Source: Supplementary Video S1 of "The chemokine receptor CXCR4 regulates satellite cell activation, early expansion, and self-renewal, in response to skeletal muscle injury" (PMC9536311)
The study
The authors delete the chemokine receptor gene Cxcr4 in mouse satellite cells (muscle stem cells) with tamoxifen-inducible Cre, and test how the cells behave in muscle and in culture.

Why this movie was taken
It belongs to the live imaging of freshly isolated satellite cells. Pax7-ZsGreen cells were sorted by FACS from adult Cxcr4 FL/FL mice with or without Ubc-creERT2, plated on gelatin-coated glass in myoblast growth medium, and both groups given 4-hydroxytamoxifen at plating. The file has no caption and the frames carry no genotype label, so it is unsure whether this is the control or the Cxcr4-deleted group. Single phase-contrast panel, 20X objective, no fluorescence. Images every 10 min; imaging is stated to begin 18 h after plating. The printed clock runs from 00:00 to 36:00, apparently hours:minutes from the start of filming. No scale bar.

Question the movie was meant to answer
Do the plated cells move, change shape or divide during the recording, and if so when?

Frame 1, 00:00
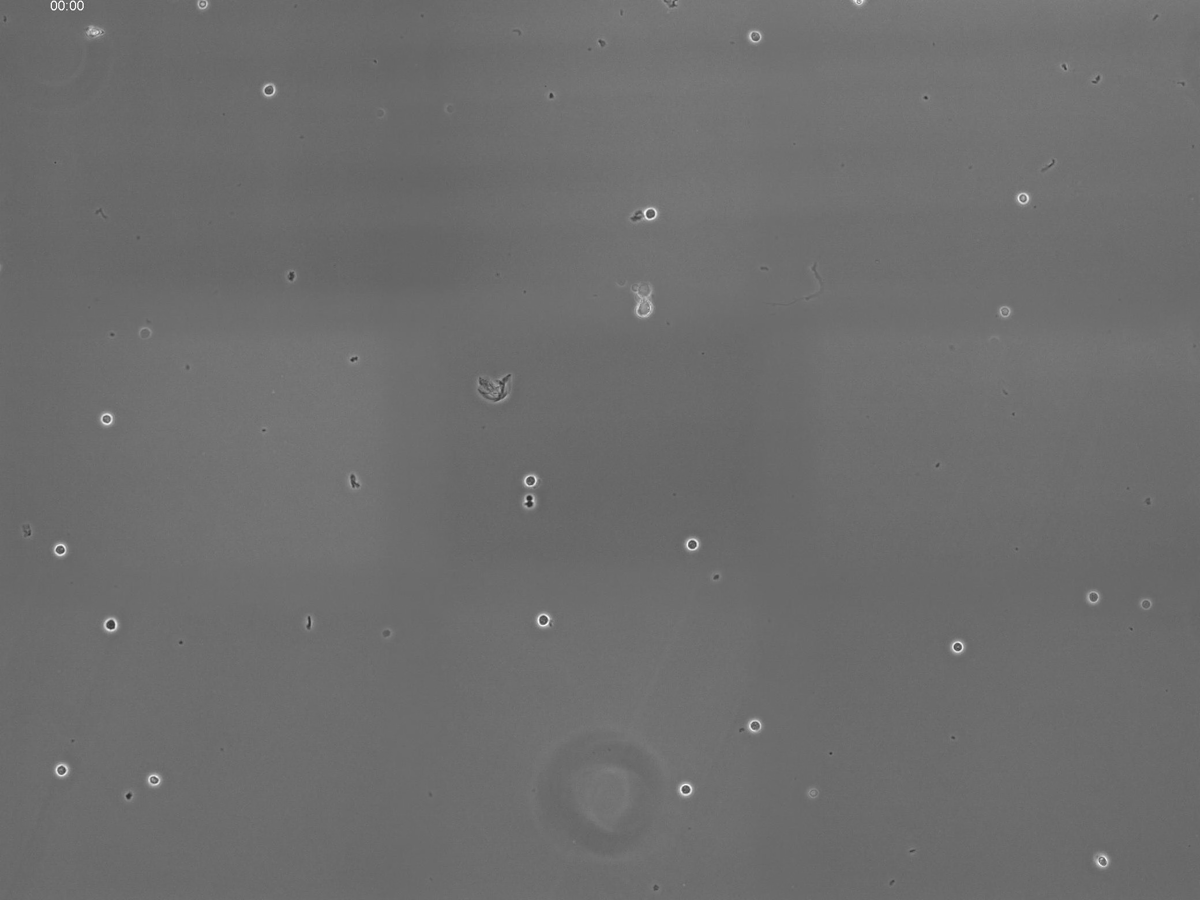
Satellite cells are the stem cells of skeletal muscle, normally held quiescent between the myofibre and its basal lamina. Injury, or isolation itself, pushes them to activate: they enlarge, rebuild their cytoskeleton, adhere, crawl and, in other cultures of freshly isolated cells, usually first divide only after more than a day. CXCR4, the receptor for CXCL12, signals through Gi proteins to pathways that promote actin remodelling, migration and survival. Tamoxifen-activated Cre can remove its gene, though existing receptor would persist until it turns over. The recording asks when these cells spread, move or divide; the genotype here is unknown.

At the start of filming, stated as about 18 h after plating, the cells still look little activated. About twenty small, isolated cells remain compact spheres, their bright phase halos showing that they are thick and barely flattened on the gelatin, with no clear lamellipodia or elongated bodies among them. Such rounding fits early exit from quiescence, but a single frame cannot exclude weak attachment or poor viability. Several paler rings are probably dying cells or ghosts, and the irregular dark pieces are probably debris from muscle digestion. The larger paired body near the centre could be a damaged cell or a doublet; its shape alone does not establish division.

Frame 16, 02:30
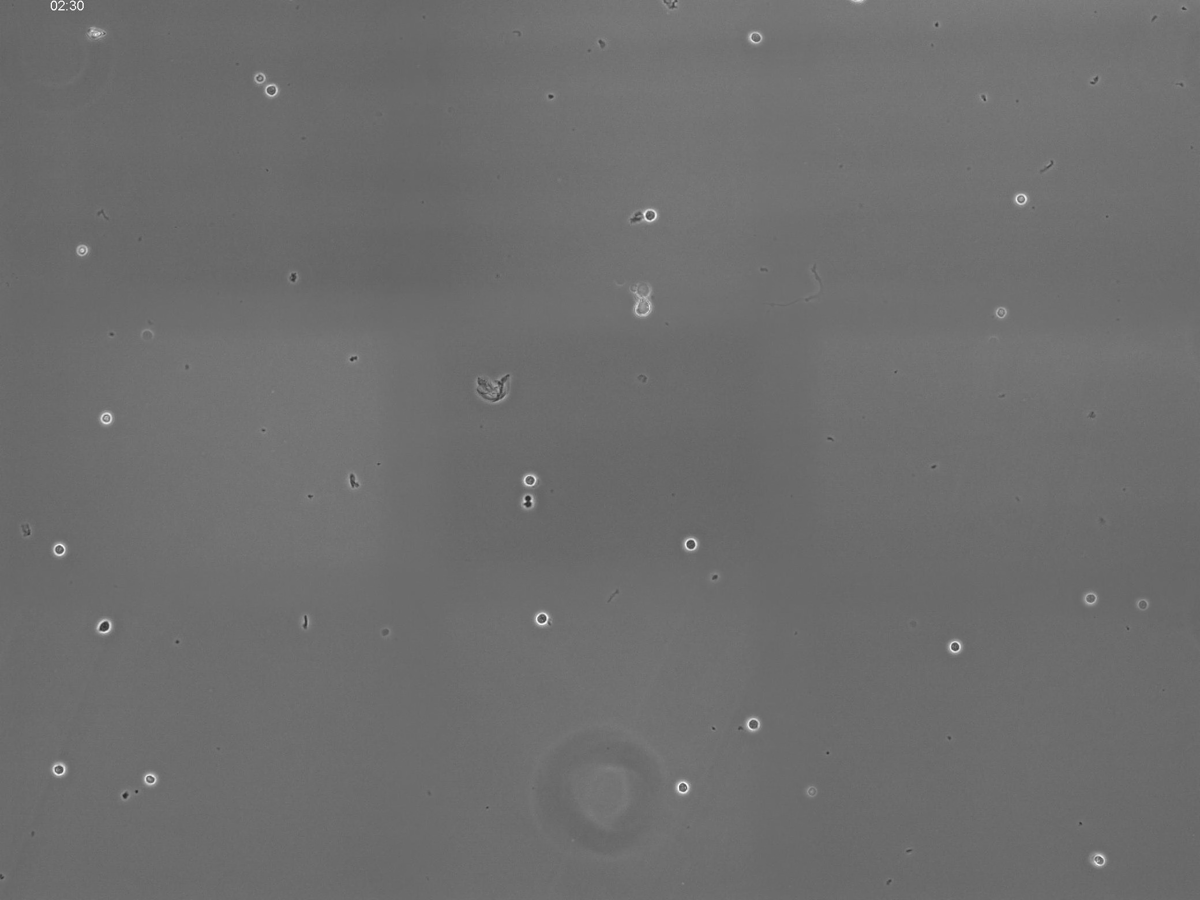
Most satellite cells are still rounded and stationary, about 20.5 h after plating if filming began at 18 h. They keep their bright halos and their positions, with no spreading, elongation or division. This fits the lag in which activating cells probably build transcripts, ribosomes and adhesion machinery before changing shape, though poorly attached or non-viable cells would look the same.

The clearest movements look passive. One round, pale body enters from the left edge and another from the top, each staying spherical with no visible protrusion while its path wanders. They are probably loose cells carried by convection or rolling. The second comes to rest against a resident sphere, so that pair arose by encounter, not by mitosis.

One cell at the lower left may be starting to differ: it creeps about half its diameter while its neighbour stays put, and its outline is slightly angular by 02:30. This could be early actin-driven polarisation, but it needs later confirmation.

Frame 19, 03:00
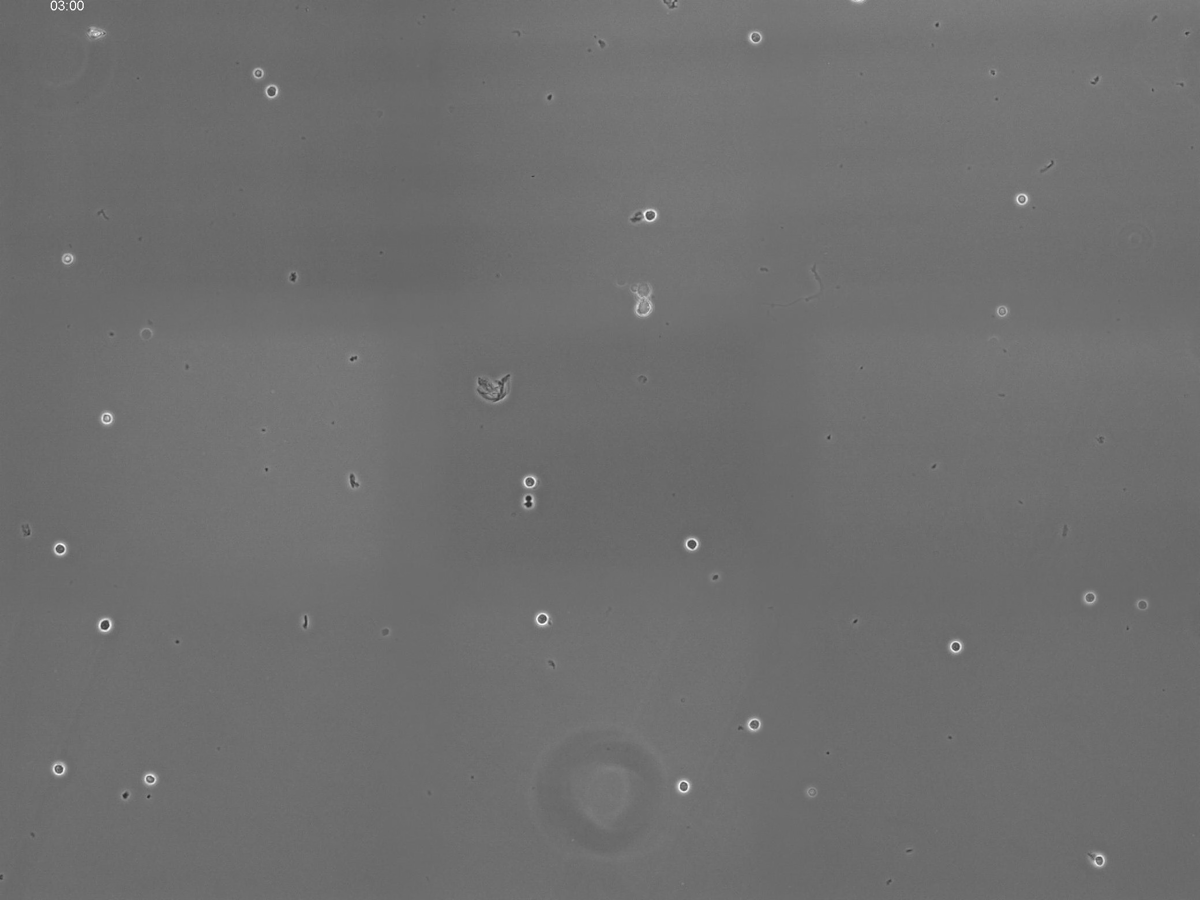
Most satellite cells are still in the rounded lag phase, with no spreading or division by 03:00. The pale cell that met a resident sphere shows that their contact was not stable: it shifts around its neighbour and then separates, while the resident stays almost in place. The two had probably formed no lasting cadherin-type junction. The other pale cell near the left edge also keeps wandering as a sphere with no visible protrusion, which again suggests loose, passive movement rather than crawling.

The lower-left cell does not confirm the early polarisation suggested before. Its angular outline becomes rounder and it barely advances, so any cortical actin activity there was brief, or the cell simply tilted.

A better candidate is the cell near the lower right corner, which has a short, thin projection on one side by 03:00. It may be a first actin-based protrusion probing the gelatin, but attached debris would look similar; persistence or movement of the cell toward it would help decide.

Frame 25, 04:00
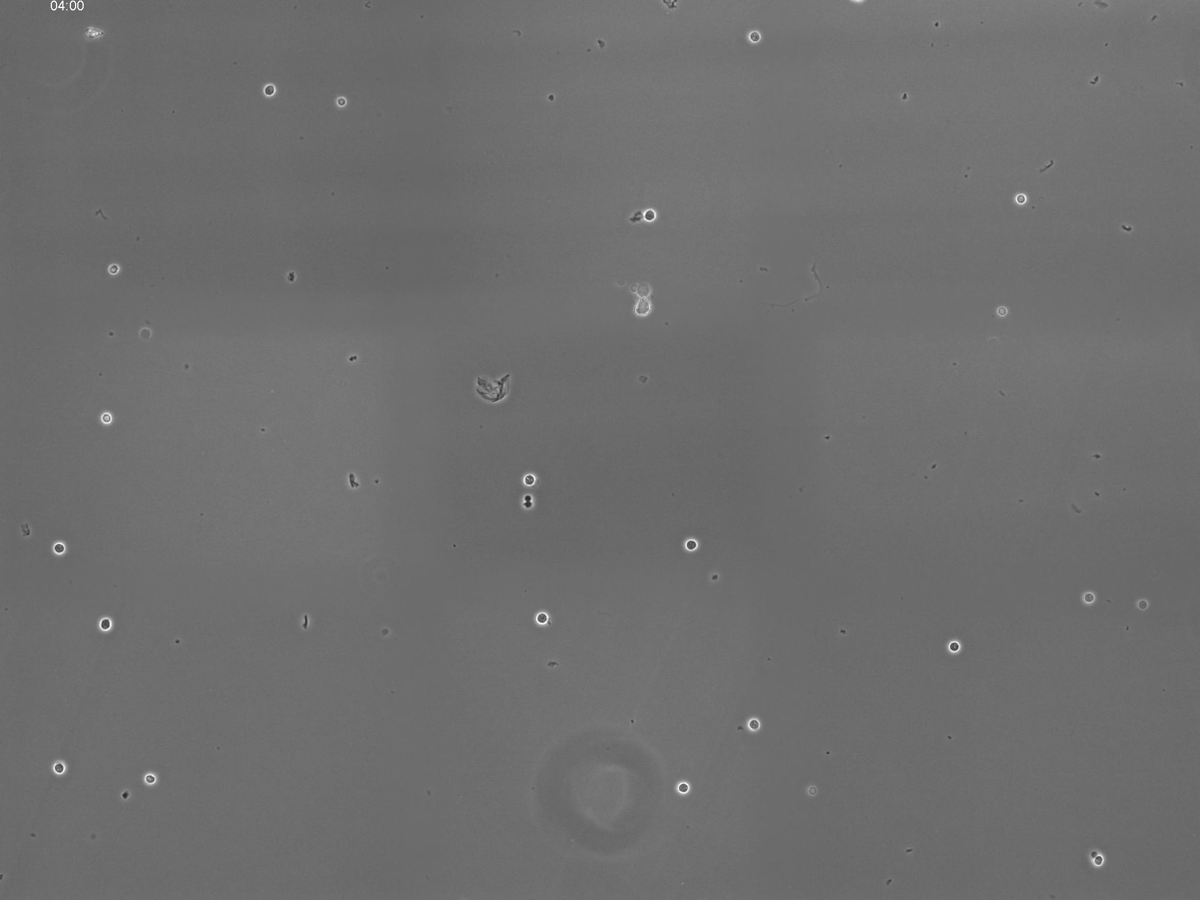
Most satellite cells remain in the rounded lag phase at 04:00, about 22 h after plating. They hold their places, with no spreading or division, so at least some grip on the gelatin seems to precede any visible remodelling for migration.

The two paler cells still travel as spheres. One crosses back past its resident neighbour, then moves away until the pair lie about five cell diameters apart; the resident barely shifts, again arguing against stable adhesion. It covers the most ground early, then slows. The other advances more steadily in roughly the same direction. Shared direction without protrusions favours gentle flow carrying loose cells. Bleb-driven crawling, reported for satellite cells on myofibres, remains possible because small blebs could be missed at this magnification and sampling.

The lower-right cell gives no support for early polarisation: its thin projection has become a compact dark lump beside a cell that has not advanced. This was probably attached debris, though a retracted protrusion cannot be excluded.

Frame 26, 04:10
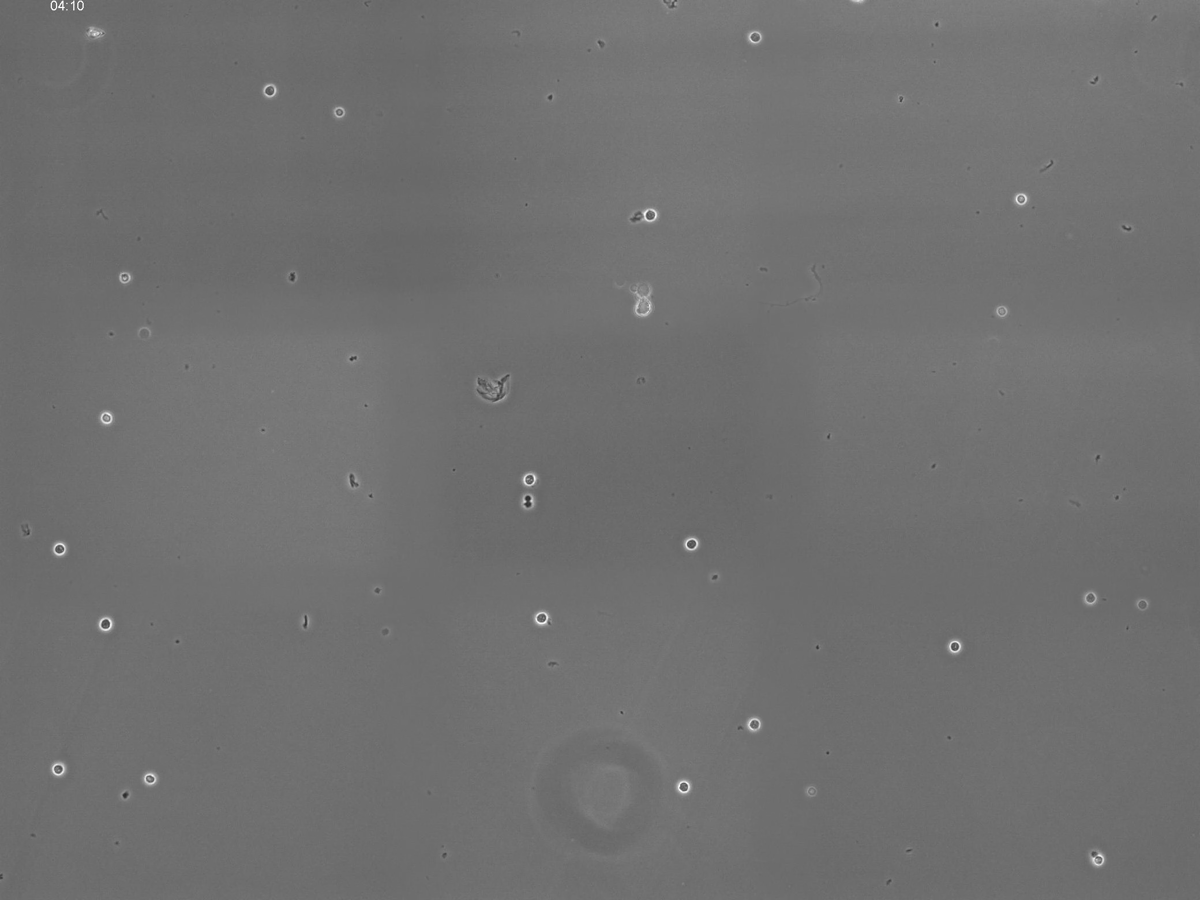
Most satellite cells remain in the rounded lag phase: over these ten minutes they keep their bright halos and positions, with no visible spreading or division. This interval is short compared with the hours usually needed for activating cells to remodel.

Only the two paler cells clearly move, each by roughly one cell diameter and still spherical, with no visible protrusion. Both drift down the field, but one also shifts sideways while the other goes almost straight. Several small debris particles, which have no motor of their own, move comparable distances in differing directions, while others stay fixed. This strengthens the case that the pale cells are loosely held and carried passively, but it corrects the earlier picture of one gentle shared flow: local convection or jostling fits better. Speed alone cannot settle this, since about a cell diameter per ten minutes, probably near 1 µm/min, is also within reach of crawling satellite cells, and bleb-driven motion remains possible.

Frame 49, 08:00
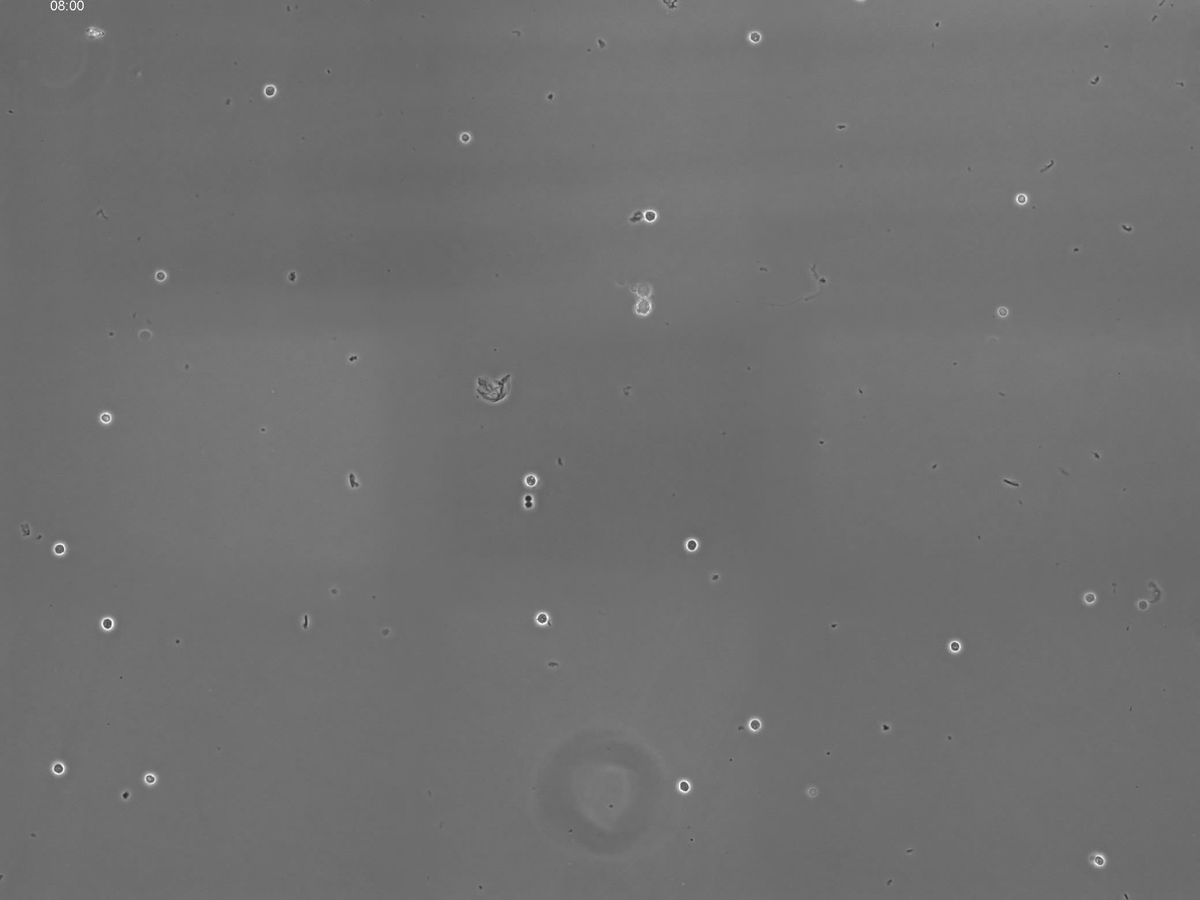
The satellite cells still show no sign of remodelling by 08:00, about 26 h after plating. Nearly all keep bright halos, round outlines and fixed positions, with no division. Activation may be advancing inside them, since growth and cell-cycle entry need not alter the outline at first, but poor attachment or lost viability would look the same.

The two mobile cells now part ways. The one nearer the left edge shifts about three cell diameters within the first 40 minutes, then stops for over three hours, still spherical; it has probably caught on the gelatin, possibly through integrins. The other ends roughly ten diameters further along but zigzags and once doubles back, without visible protrusions. Its halo dims midway and recovers, as expected if it lifts out of focus and settles. This favours a loosely held, passively carried cell, though bleb-driven motion is not excluded.

The lower-right cell has largely lost its dark lump without advancing, which further supports attached debris.

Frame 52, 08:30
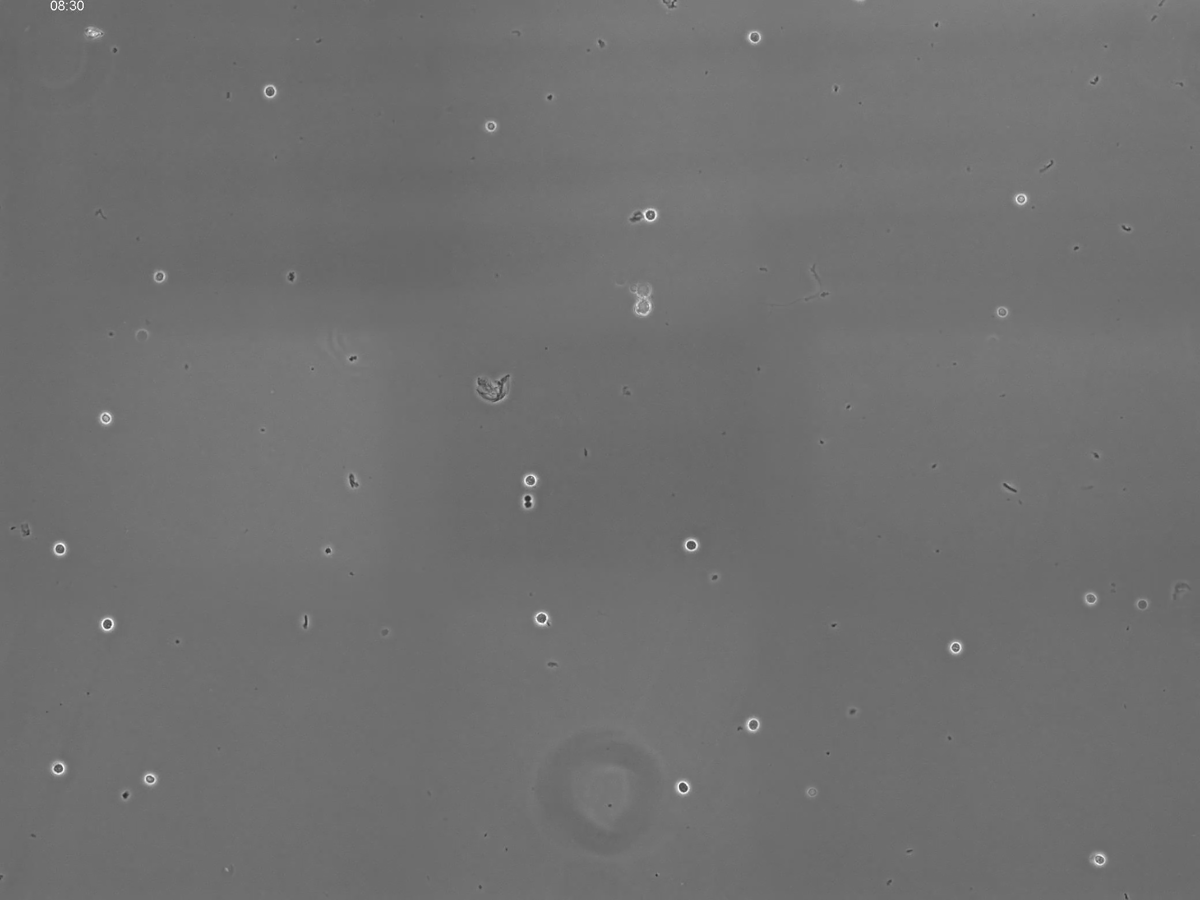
The satellite cells remain in the rounded lag phase, about 26.5 h after plating. Nearly all keep their bright halos and positions, and none spreads, elongates or divides. The mobile cell that had stopped near the left edge also stays put, which fits lasting attachment, though settling without active adhesion would look the same.

The remaining mobile cell, in the upper part of the field, first slips back by less than a diameter, then reverses and moves faster, ending about two diameters away. It stays spherical, with no visible leading edge. A debris speck near the central cells covers almost the same net distance in nearly the same direction, but without the initial reversal, while another speck drifts the opposite way. Motorless particles can therefore move as far as this cell does, so local convection or jostling probably carries it. Blebs too small or too brief to catch remain possible. There is still no clear onset of active migration.

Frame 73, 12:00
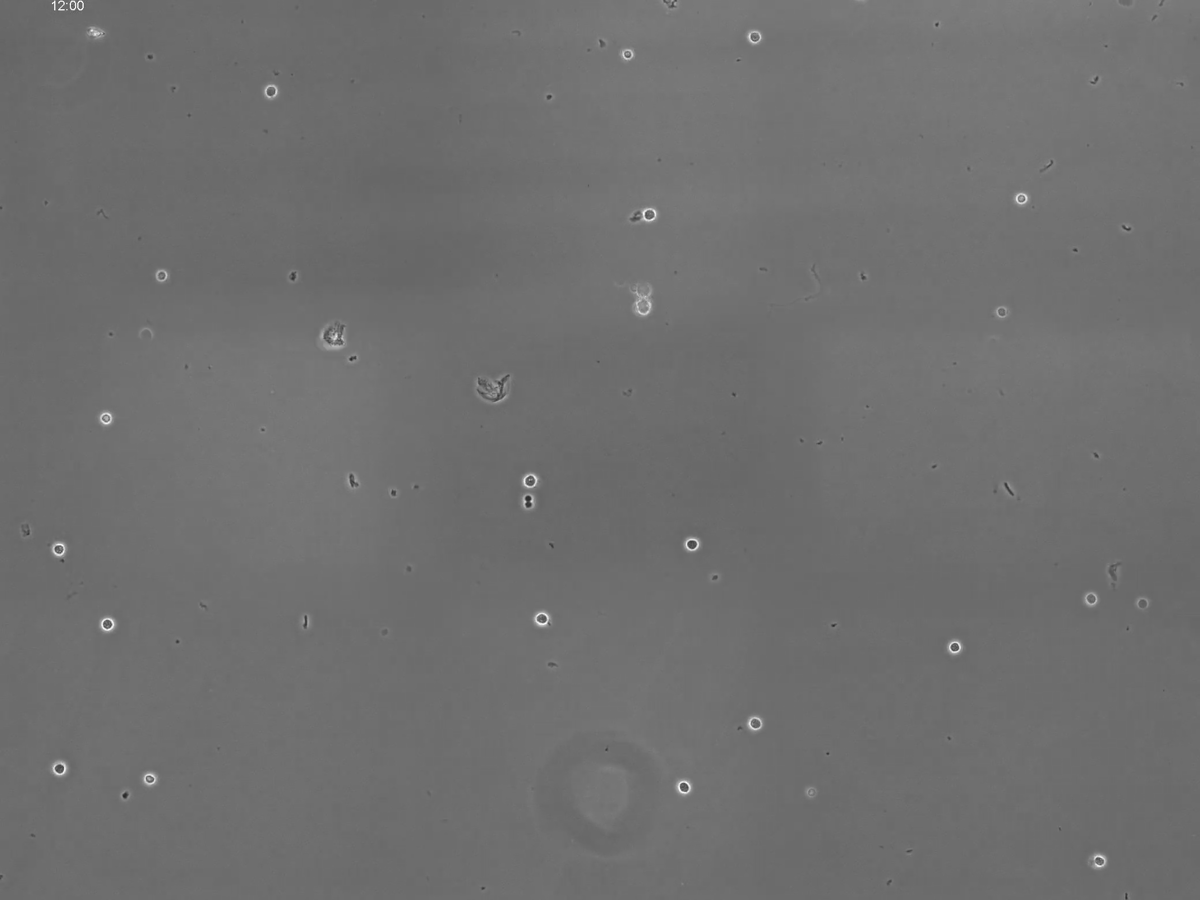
The first sign of activation appears by 12:00, about 30 h after plating, as slow growth. The central cell above the dark doublet is about 6% wider than at the start, and three others, the lower-central cell, the one near the bottom centre and the one beside the upper-central fragment, are about 4% wider. Several small cells with bright centres have not enlarged, so a focus change is an unlikely cause. In other work, satellite cells grow substantially before their first S phase, and leaving quiescence takes about 36 h [PMC8836154]; slow osmotic swelling would look similar. All residents keep bright halos and their places, without spreading or division.

The one mobile cell rests until about 09:00, moves quickly by 09:40, then advances unevenly, ending about eleven diameters away. It stays round with no visible leading edge. Such pauses and jumps suit a loosely tethered cell caught and released by local currents, although intermittent bleb-driven crawling remains possible.

The large ragged body among the left-central cells is not a newly spread cell. It comes into focus by 09:00, then turns, fades and wanders back, so it is probably a tumbling muscle fragment or dead cell.

